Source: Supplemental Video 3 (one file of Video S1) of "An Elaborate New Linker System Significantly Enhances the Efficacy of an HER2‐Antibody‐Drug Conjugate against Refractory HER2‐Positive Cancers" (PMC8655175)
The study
The authors build HER2-targeting antibody-drug conjugates (LCB-ADCs) from trastuzumab, a cleavable linker and the tubulin inhibitor MMAF, and compare them with the approved conjugate T-DM1 in cultured cancer cells and mouse tumour models.

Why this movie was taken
It is part of the live imaging of JIMT-1 cells, a human breast carcinoma line with low HER2 expression. Cells were treated with T-DM1, LCB-ADC2 or LCB-ADC3 at 0.25 µg/ml; the legend gives 72 h and real-time recording. The files are not labelled by treatment. If they run control, T-DM1, LCB-ADC2, LCB-ADC3, this one is LCB-ADC2, but that is a guess and it could be another condition. Single panel, greyscale transmitted light that looks like phase contrast, with no fluorescent marker. Small text in the frame corners is mostly illegible; frame interval and scale are not stated. Many frames in the file are repeats.

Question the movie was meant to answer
How do the shape, division and survival of JIMT-1 cells change, if at all, during the recording under this treatment?

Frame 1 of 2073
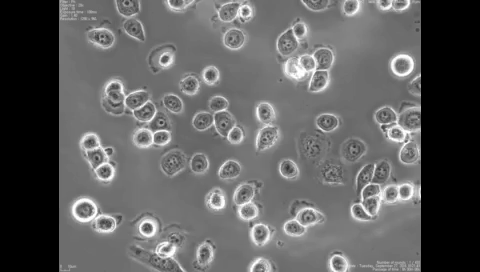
JIMT-1 cells are growing here as a sparse epithelial culture, singly and in small clusters that probably arise as daughters stay attached after division. Most are interphase cells, compact and adherent, with intact nuclei and dark nucleoli. Several extend thin, ruffled lamellipodia, so their actin-driven edges are active.

A dividing cell normally rounds up, builds a microtubule spindle, separates its chromosomes and respreads as two daughters. The conjugate is designed to break that cycle. From other work, the antibody binds HER2 and is internalised, and lysosomal processing frees the drug, which disrupts tubulin assembly and stalls cells in mitosis. Low HER2 limits how much drug each cell takes in, so responses may be delayed and uneven. Which conjugate, if any, is present here is uncertain.

The population looks largely healthy at the start. A few smooth, strongly refractile spheres could be mitotic or weakly attached cells, and phase contrast alone cannot separate these. Small bright adjoining pairs may be recent daughters. Two very flat, granular cells near the right-hand cluster differ from their neighbours; they may be highly spread or already damaged. Because uptake and mitotic arrest take hours, this variety is probably baseline. The test is whether rounded cells divide, stay arrested or die.

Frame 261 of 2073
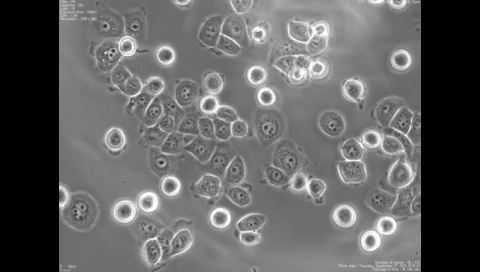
Over roughly nine hours by the on-screen clock, JIMT-1 cells first divide normally, then stop finishing division. In about the first six hours at least five round cells cleave. One beside the central island and one of the trio at far left each pinch into two about 30 to 40 minutes after rounding, and their daughters flatten with clear nucleoli. Others take up to about two and a half hours. These divisions give this culture its own baseline and fit a lag before enough drug reaches tubulin.

In the last three hours I see no clean cleavage, and smooth refractile round cells rise to between fifteen and twenty. Several, such as the pair at the lower right, stay round for over three hours. That suggests delayed mitosis, consistent with tubulin inhibition, though phase contrast cannot show spindles. Their outlines are intact, so widespread death has not begun.

Most other cells have spread and joined into islands with tight borders, so adhesion looks intact. The flat, granular cells persisted with intact nuclei, so damage there seems less likely.

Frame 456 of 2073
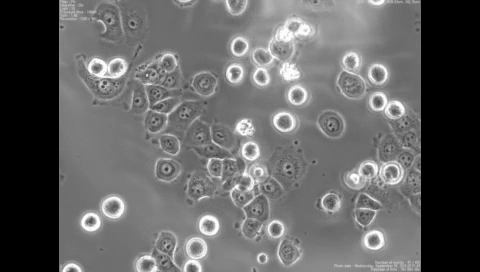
JIMT-1 cells now leave prolonged rounding by abnormal exit as well as by probable death. Over nearly seven hours, the large flat cell just right of the central island became a sphere within about 20 minutes and has stayed uncleaved for about four hours, while others accumulated to roughly 25 round cells. Because an attached interphase cell became round, loose attachment is now a weaker explanation than mitotic arrest.

Two cells at lower right, round since before the last note, blebbed violently but survived. One drew into three small bodies, and two flat nucleated cells with a shared border now stand there, which suggests a multipolar or uneven division. The other broke into knobs, gathered into smooth bodies, and the largest flattened into a nucleated cell. Blebbing therefore can accompany disordered mitotic exit. A third cell, beside the large sphere, became a knobbly mass about 14 hours into the recording and has not recovered, so it is the clearest probable apoptosis so far.

Interphase cells keep spreading and crawling with intact nucleoli, so damage remains selective.

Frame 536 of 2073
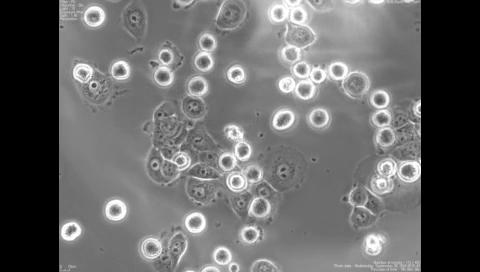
Mitotic entry now outpaces mitotic exit, so JIMT-1 cells are piling up in arrest. Over just under three hours, round cells rose from about 25 to nearly 40, and I see no completed cleavage among those I can follow. The clearest case is the isolated oval cell right of the central island, which lost its visible nucleoli and rounded within about half an hour, then stayed round for over two hours. Fast entry with no exit fits a spindle that cannot satisfy the checkpoint. Its larger round neighbour has become oval without forming a furrow.

Blebbing again has open outcomes. Near the upper right, a round cell blebbed, stretched into a two-lobed shape, then became a single smooth round cell again within about half an hour, like a cleavage that failed. The isolated round cell at the lower right blebbed late in the interval, and its fate is undecided. The knobbly cell beside the large oval one stays shrunken, which still fits apoptosis.

The central island is losing cells to rounding, while the broad flat cell beside it keeps its nucleus and nucleoli. That supports cell-cycle-dependent injury over general toxicity, though there is no untreated comparison here.

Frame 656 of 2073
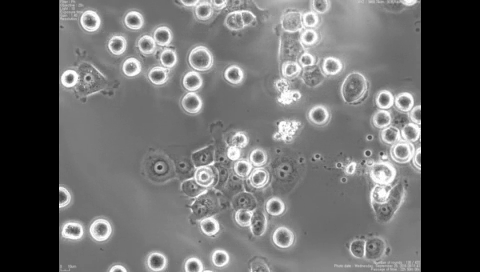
Prolonged mitotic arrest is now resolving in two ways, cell death or abnormal-looking exit, while new cells still round up. JIMT-1 cells in the right-hand cluster lose their flat shape, and round cells reach roughly 45 over about four hours. The large cell beside the central island stayed intact for most of this interval, then became a knobbly mass within about 20 minutes. After nearly ten hours round, that fits apoptosis following failed mitosis. Its neighbour is still smooth after over six hours.

Other blebbing cells survive. The lower-right cell's blebs settled into two unequal, joined cells that respread, apparently with nuclei. Near the upper edge, one knobbly cell drew into three bodies within about 20 minutes, and these flattened against one another, which suggests a three-way division from a multipolar or broken spindle. Blebbing alone does not mean death.

Beside the right-hand cluster, another blebbed cell did disintegrate, leaving small bodies and a shrunken remnant. Uneven drug loads probably contribute, and in other cultured cells death and slippage also compete within each arrested cell (PMC3006339).

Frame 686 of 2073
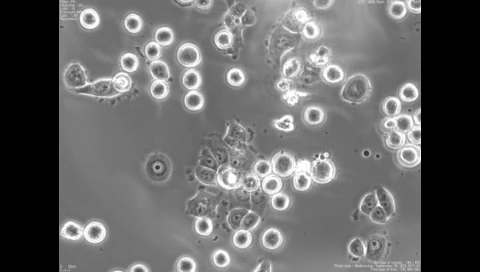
Mitotic entry and exit are both active in this hour, so the round population stays large while its members change. The broad flat cell beside the central island, with nucleoli visible until midway, became a large sphere within about 20 minutes by the on-screen clock. Such late rounding fits injury that waits for mitosis, though stress-induced retraction is possible.

Other cells go the other way. At the far left, a round cell flattened over about 40 minutes into a single nucleated cell without a visible furrow. This could be mitotic slippage, in which cyclin B falls despite a faulty spindle, but simple respreading is possible. Three joined, nucleated cells at the lower right became clear as overlying bright cells drifted away. They appear to be the two survivors of the disordered division seen there at about ten hours, joined later by a small neighbour. Daughters of an abnormal exit can therefore keep their nucleoli and adhesion for at least fourteen hours.

Death continues: a round cell below the upper edge broke into knobs, and the earlier knobbly mass shrank into a compact remnant. Its smooth neighbour remains intact after over seven hours, so fates still diverge.

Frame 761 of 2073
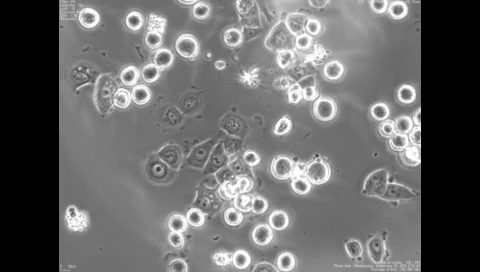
The mitotic block is leaky: some JIMT-1 cells die from the rounded state, while at least one divides. Over about two and a half hours, a smooth round cell above and left of the central island became a lobed pair, then two similar rounded cells. These flattened within roughly an hour and now have visible nucleoli. This is the first clean two-way division I see since the early hours. Probably this cell held too little drug to block its spindle, though accurate chromosome separation can't be judged here.

Nearby, an isolated round cell broke into blebs within about 25 minutes and shrank to a spiky remnant, probably by apoptosis. The long-arrested smooth neighbour right of the island blebbed after about nine hours round and drew into small joined bodies within about 20 minutes, so death and aberrant division are both possible. Others fragmented in the upper-left group and at the lower left.

Meanwhile, the flat oval cell at upper right rounded into a large sphere within an hour, so possible mitotic entry continues. The far-left cell that respread stays flat but gains bright inclusions, possibly vacuoles, so its recovery is uncertain. Island cells still crawl, so interphase motility persists.

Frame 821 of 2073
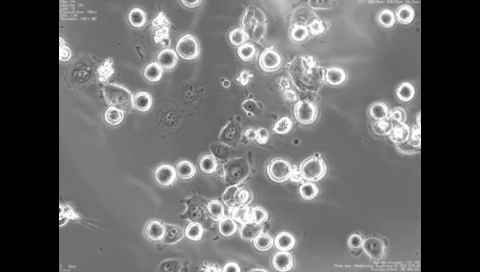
Mitotic entry is now eroding the central island. Over about two hours, one of two neighbouring flat cells on its left compacted and became a refractile sphere. An island cell followed within about 40 minutes, and the second neighbour, with a single large nucleolus, stayed flat until rounding in the last 20 minutes. All three remain uncleaved, though too briefly to call arrested. Their staggered timing again fits injury exposed at mitosis.

Death is sudden: a round cell at upper left became a knobbly mass within about 20 minutes, probably by apoptosis. A small round cell right of the island blebbed, then became two unequal bodies, either fragmentation or aberrant division.

Exit is still possible. The daughters from the earlier division have thinned further and keep distinct nucleoli. The far-left cell shows fewer bright inclusions, so its recovery looks more plausible. The large flat cell at upper left partly rounded, then respread within about 20 minutes, so brief retraction alone does not mean mitosis.

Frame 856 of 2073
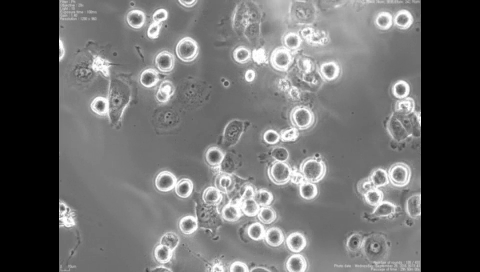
Mitotic entry, death and abnormal-looking exit continue side by side over about 70 minutes. One flat cell in the central island, with a prominent nucleolus, became a refractile sphere within roughly 20 minutes, further thinning the interphase pool, while the two large spheres right of the island remain uncleaved.

Blebbing again leads to uncertain fates. The round cell beside the large flat cell at upper left broke into several knobs, then drew together into two joined bodies. This could be a failed or uneven division or apoptotic condensation. Another mass in the upper-left group, knobbly for over two hours, has also drawn into a smooth elongated body, so death is not certain there. The knobbly mass beside the far-left cell has only shrunk and sharpened, which still fits apoptosis. Near the upper edge, another round cell turned knobbly and has not recovered.

At lower right, the smaller daughter of the earlier uneven division, which had drawn up, flattened again and shows a nucleus. That is respreading by an interphase cell, not slippage. The upper-left flat cell contracted and respread again, while flat cells in the right-hand cluster keep ruffled edges, so adhesion and actin-driven motility still work.

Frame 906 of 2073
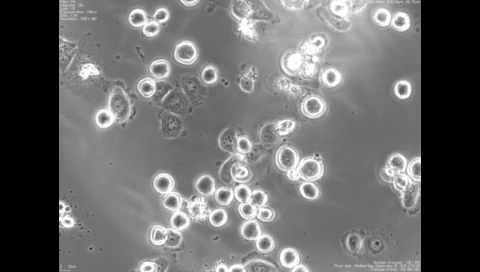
Death now reaches a cell that was not in the rounded state. On the left of the central island, the broad granular cell stayed flat with visible nucleoli for most of these roughly 100 minutes, then collapsed into a knobbly mass within about 20 minutes. I saw no rounding beforehand, so this weakens my view that injury is exposed only at mitosis. The cell may have slipped out of an earlier arrest and died afterwards, or been poisoned in interphase, and whether this is apoptosis is uncertain.

Exit continues too. At upper left, one blebbed cell that had drawn into two bodies flattened into two nucleated neighbours with a shared border, and the other pair separated into two smooth round cells, so apoptosis now looks unlikely for both. Right of the island, a round cell respread without a visible furrow. Nearby, a small flat cell polarised and crawled several cell widths toward the upper edge, so motility persists.

The large spheres there remain uncleaved.

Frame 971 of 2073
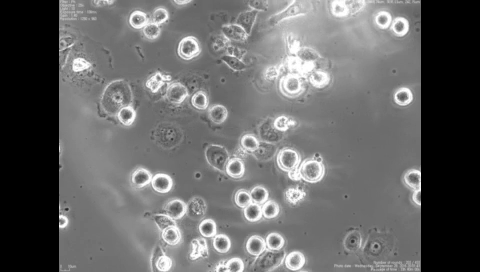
A dead cell now loses its membrane while other rounded JIMT-1 cells start to die. Over about two hours, the granular island cell that collapsed in the last interval turned into a faint granular ghost within roughly 20 minutes and stayed that way. Its contents leaked within about 40 minutes of its being flat, so rapid lytic death is as likely as secondary necrosis after apoptosis. New fragmentation hit three round cells, at upper left, below the large spheres and at lower left. The large spheres themselves remain uncleaved.

In the central island, two flat nucleated cells stretched into spindles and separated. One stayed beside its round neighbour. The other crawled away toward the upper left within about 20 minutes, then drew up into a rounded shape, so its motility was intact just before it contracted.

The knobbly cell near the upper edge shrank into a pale granular body with a thin halo, so it did not recover. Most of the right-hand cluster passed beyond the field edge within about 20 minutes, leaving two round cells at the border, so its fate is unknown.

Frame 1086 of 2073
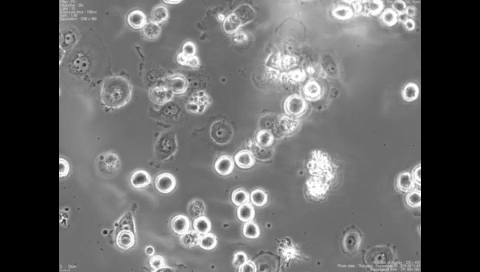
Prolonged arrest now gives way to collapse in the two large spheres right of the central island. Over nearly four hours they stayed smooth and uncleaved until the last 40 minutes, when both became bright knobbly masses, probably by apoptosis. Both had been round for more than thirteen hours, so surviving long arrest is not recovery. Their near-simultaneous collapse may reflect similar drug load or arrest time.

Other JIMT-1 cells change shape without that outcome. The island cell that had crawled away and rounded respread within about 20 minutes, with a prominent nucleolus, and stayed flat. So brief a rounding looks like retraction by a migrating interphase cell, not arrest and slippage. At upper left, a large round cell blebbed into several lobes that smoothed into three joined bodies, perhaps a multipolar division, though fragmentation is possible.

Rounding continues too: a flat island cell became a sphere early in the interval. The four-cell round cluster persists uncleaved, so fates remain staggered.

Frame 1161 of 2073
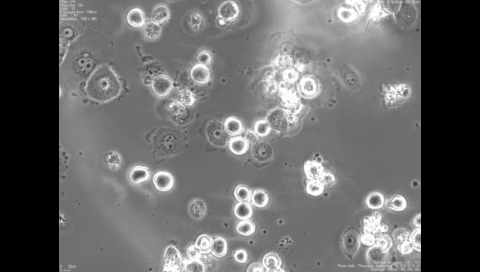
Leaving the round state is again abrupt, and its outcome is unclear. Over about two and a half hours, three more JIMT-1 cells stayed smooth and round until late, then became knobbly within about 25 minutes of each other: the isolated cell at far right, one beside the central island and the largest of the right-hand round group. Blebbing means the actin cortex is contracting against a weakened membrane attachment, which happens in apoptosis but also during disordered mitotic exit.

The two collapsed large spheres slowly retracted their blebs into compact bright bodies, with a third, smaller body beside them that may be the remnant that lay between them earlier. None has flattened, so condensed corpses remain likelier than daughters. The three-lobed cell at upper left re-formed as one large and one small sphere, probably because failed furrows regressed.

The four-cell round cluster remains uncleaved after about eight hours, consistent with sustained arrest. The cell that crawled from the island stays flat with its nucleolus, and other flat cells still crawl, so interphase survival continues.

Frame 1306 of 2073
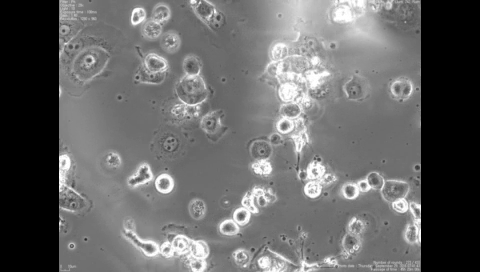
JIMT-1 cells held in the round state are now leaving it by both routes. Over about five hours, the four-cell round cluster stayed smooth until midway; then two members blebbed into irregular masses while two remain round and uncleaved. At upper left, a round cell became knobbly and shrank into a small, bright body, probably by apoptosis.

Other cells survive the exit. The larger of the two stacked spheres at upper left flattened within about 50 minutes into a broad cell without a visible furrow, which suggests mitotic slippage and possibly a doubled genome. The blebbed cell at far right smoothed into two joined, similar bodies within about 100 minutes, so it probably attempted division, though neither has respread.

The three bodies beside the former large spheres have not respread, and the smallest turned granular and ragged, so death now looks likelier there.

The cell that crawled from the island keeps its nucleolus and has become angular and polarised, so its cytoskeleton still works in interphase.

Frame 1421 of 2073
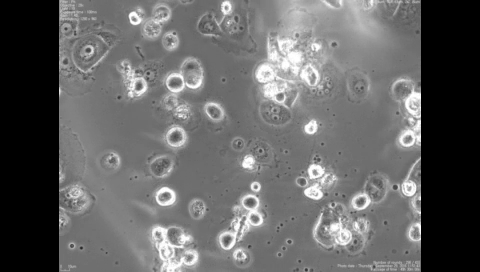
Leaving the round state is proving reversible or incomplete for several JIMT-1 cells. Over about four hours, the far-right cell lost the cleft between its two bodies and became one, so I read its division attempt as failed cytokinesis. Left of the four-cell cluster, another round cell blebbed, drew into two joined bodies for about an hour, then merged and flattened as one cell. That is a second likely failed cytokinesis. The cluster members that blebbed earlier gathered into smooth round bodies, so they were not simply dead.

At upper left, the broad cell I read as possible slippage rounded up again. The cell that crawled from the island contracted, partly respread and contracted again, showing unstable adhesion.

Death and entry continue. Another cluster member blebbed, then shrank into a granular remnant, probably by apoptosis. A surviving daughter of the division at about 24 hours, with several nucleoli, became a sphere in the last 25 minutes. About 25 hours after its birth, this fits a second mitotic entry.

A flat cell right of the island contains several small rounded compartments, possibly micronuclei from failed chromosome separation, though vacuoles could look similar.

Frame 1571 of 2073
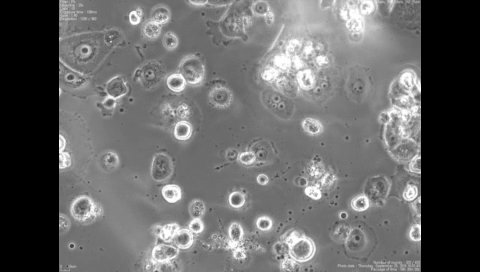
Membrane failure, interphase survival and late rounding all proceed over these roughly five hours. Of the three bodies beside the former large spheres, the upper one stayed bright until late, then became a granular ghost within about 40 minutes. The smallest has now lost its contents, so corpses, probably ending in secondary necrosis, fit best. In the lower-centre group another knobbly mass broke into scattered debris.

Other JIMT-1 cells re-adhere. The oval cell below the paired spheres at upper left is the one that crawled from the island; it flattened again with its nucleolus, so this is respreading, not slippage. Nearby, a small body left when a blebbing cell split in two became angular and flat within the last hour, a survivor of a disordered exit.

At lower right a broad flat cell crawled, turned angular, then became a large sphere within about 50 minutes, possibly late mitotic entry, while its flat neighbour kept its nucleolus. The daughter that rounded again stays uncleaved after more than five hours. The cell with possible micronuclei survives, so such abnormality isn't immediately lethal.

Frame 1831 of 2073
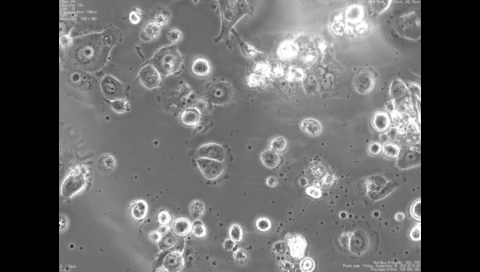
Re-adhesion is now prominent among surviving JIMT-1 cells, though their recovery is incomplete. Over roughly nine hours, the larger of the paired cells at upper left flattened without a visible furrow and now shows a nucleus-like centre. This fits mitotic slippage or simple respreading. Its partner remains round and uncleaved, as does the daughter that rounded again more than fourteen hours ago.

At lower centre, an isolated round cell, apparently re-formed from a cluster member that had blebbed about eleven hours before, flattened soon after the first 90 minutes. The cell left by the failed cytokinesis, with several nucleoli, then crawled to it, and the two now share a straight border. They resemble daughters, but migration and new contact made this pair.

The large sphere at lower right turned irregular in the first half, then became a bright knobbly mass beside a smaller round body, by fragmentation or very uneven division. Right of centre, a flat cell contracted gradually over hours, which suggests retraction more than mitotic entry. The cell with possible micronuclei now shows several larger compartments with dark nucleoli, so multiple nuclei fit better than vacuoles, and survival does not mean normal division.

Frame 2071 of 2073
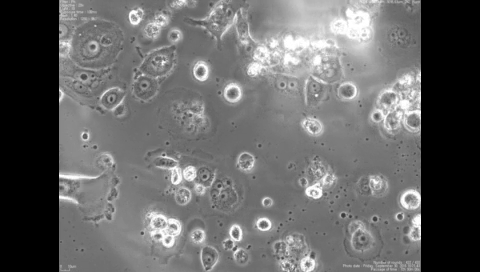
Late survivors remain motile, but several carry abnormal nuclei and new arrests and deaths continue. Over roughly eight hours, the joined pair at lower centre crawled together and met a third flat, nucleolated cell. One of the pair already held about four nucleus-like compartments within the first hour, before the third cell joined, so its multinucleation needs no fusion and probably comes from failed division. At the end one single-nucleus cell lies apart behind its own border, and a curved line across the broad cell suggests the other still overlaps it.

The daughter that had rounded again blebbed after about 20 hours, shrank and left only granular material, so one successful division did not protect it at the next. The flat, nucleolated cell that once crawled from the island elongated, then rounded within about 20 minutes and has stayed uncleaved for over three hours, probably a late mitotic arrest. The knobbly mass at lower right became a granular cluster within about half an hour, favouring fragmentation and membrane failure over division.

At far left, a cell pushes out a broad ruffled lamella. The movie therefore ends with staggered arrest, death and abnormal survival, consistent with tubulin inhibition, though treatment remains unconfirmed.

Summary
JIMT-1 cells must round up and build a microtubule spindle to divide; here they divided normally for about six hours, then most rounded cells failed to finish. The culture spread into islands by 9 h, and at least five cells cleaved early, some within 30 to 40 minutes of rounding. After that, round cells accumulated: fifteen to twenty by 9 h, about 25 by 16 h and about 45 by 23 h. Some stayed uncleaved for 9 to 14 h or more, which fits a spindle checkpoint held on.

From about 10 h, fates diverged. Some round cells blebbed and shrank, probably by apoptosis, and some corpses became granular ghosts. Others blebbed and survived as two or three unequal bodies, failed cytokinesis or respread cells. One clean late division, at about 24 h, gave two flat nucleated daughters; one rounded again 25 h later, stayed uncleaved for about 20 h and broke up. By 72 h, remnants and debris lay among fewer smooth round cells and broad, sometimes multinucleate survivors, some still motile. Staggered mitotic entry and uneven drug load probably explain the asynchrony; competition between slippage and death in each arrested cell, known from other lines (PMC3006339), may add to it.

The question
Partly answered. Shape changed from flat to round, then to fragmented or broadly spread (frames 1, 656, 1306 and 2071). Division was normal at first, then mostly blocked or abnormal, though leaky: frame 761 shows the late daughters. Survival fell, but incompletely: frame 906 shows arrest and death together, and frame 2071 shows remaining flat cells. These changes fit tubulin inhibition. Two of the paper's three companion movies instead fill the field by 72 h with few round cells, and the third shows arrest like this one, so arrest is not simply how this line behaves. Those movies are unlabelled and were filmed on different dates, so this movie cannot show that a particular conjugate, or HER2 uptake, caused the effect. Without spindle, DNA or death markers, arrest and apoptosis remain inferences; movement in and out of the field prevents a reliable survival count.

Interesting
1. Broad survivors with prominent nucleoli or several nucleus-like compartments persist (frames 1306 and 2071). Failed cytokinesis was seen before one such survivor flattened (frames 1306 to 1421), so they may be polyploid and able to seed regrowth. Confidence is moderate. Test with H2B and cyclin B reporters, DNA-content measurement and regrowth after drug washout.

2. Sensitivity changed with time, even within one lineage. Cells divided normally for six hours, and a cell that divided at 24 h produced a daughter that arrested at its next rounding, at about 49 h, and broke up. Drug may build up in tubulin-bound form between mitoses, or damage from the first division may be carried over. Confidence is high for the sequence, low for the cause. Test with a labelled conjugate, tubulin imaging and lineage tracking.

3. Blebbing was often reversible: knobbly cells became joined bodies, and some respread with nuclei (frames 456, 656 and 906). This could reflect disordered cytokinesis under cortical contraction rather than commitment to death. Confidence is high that some recovered, low on mechanism. Test with a caspase-3 reporter, a membrane-integrity dye and labelled myosin II.

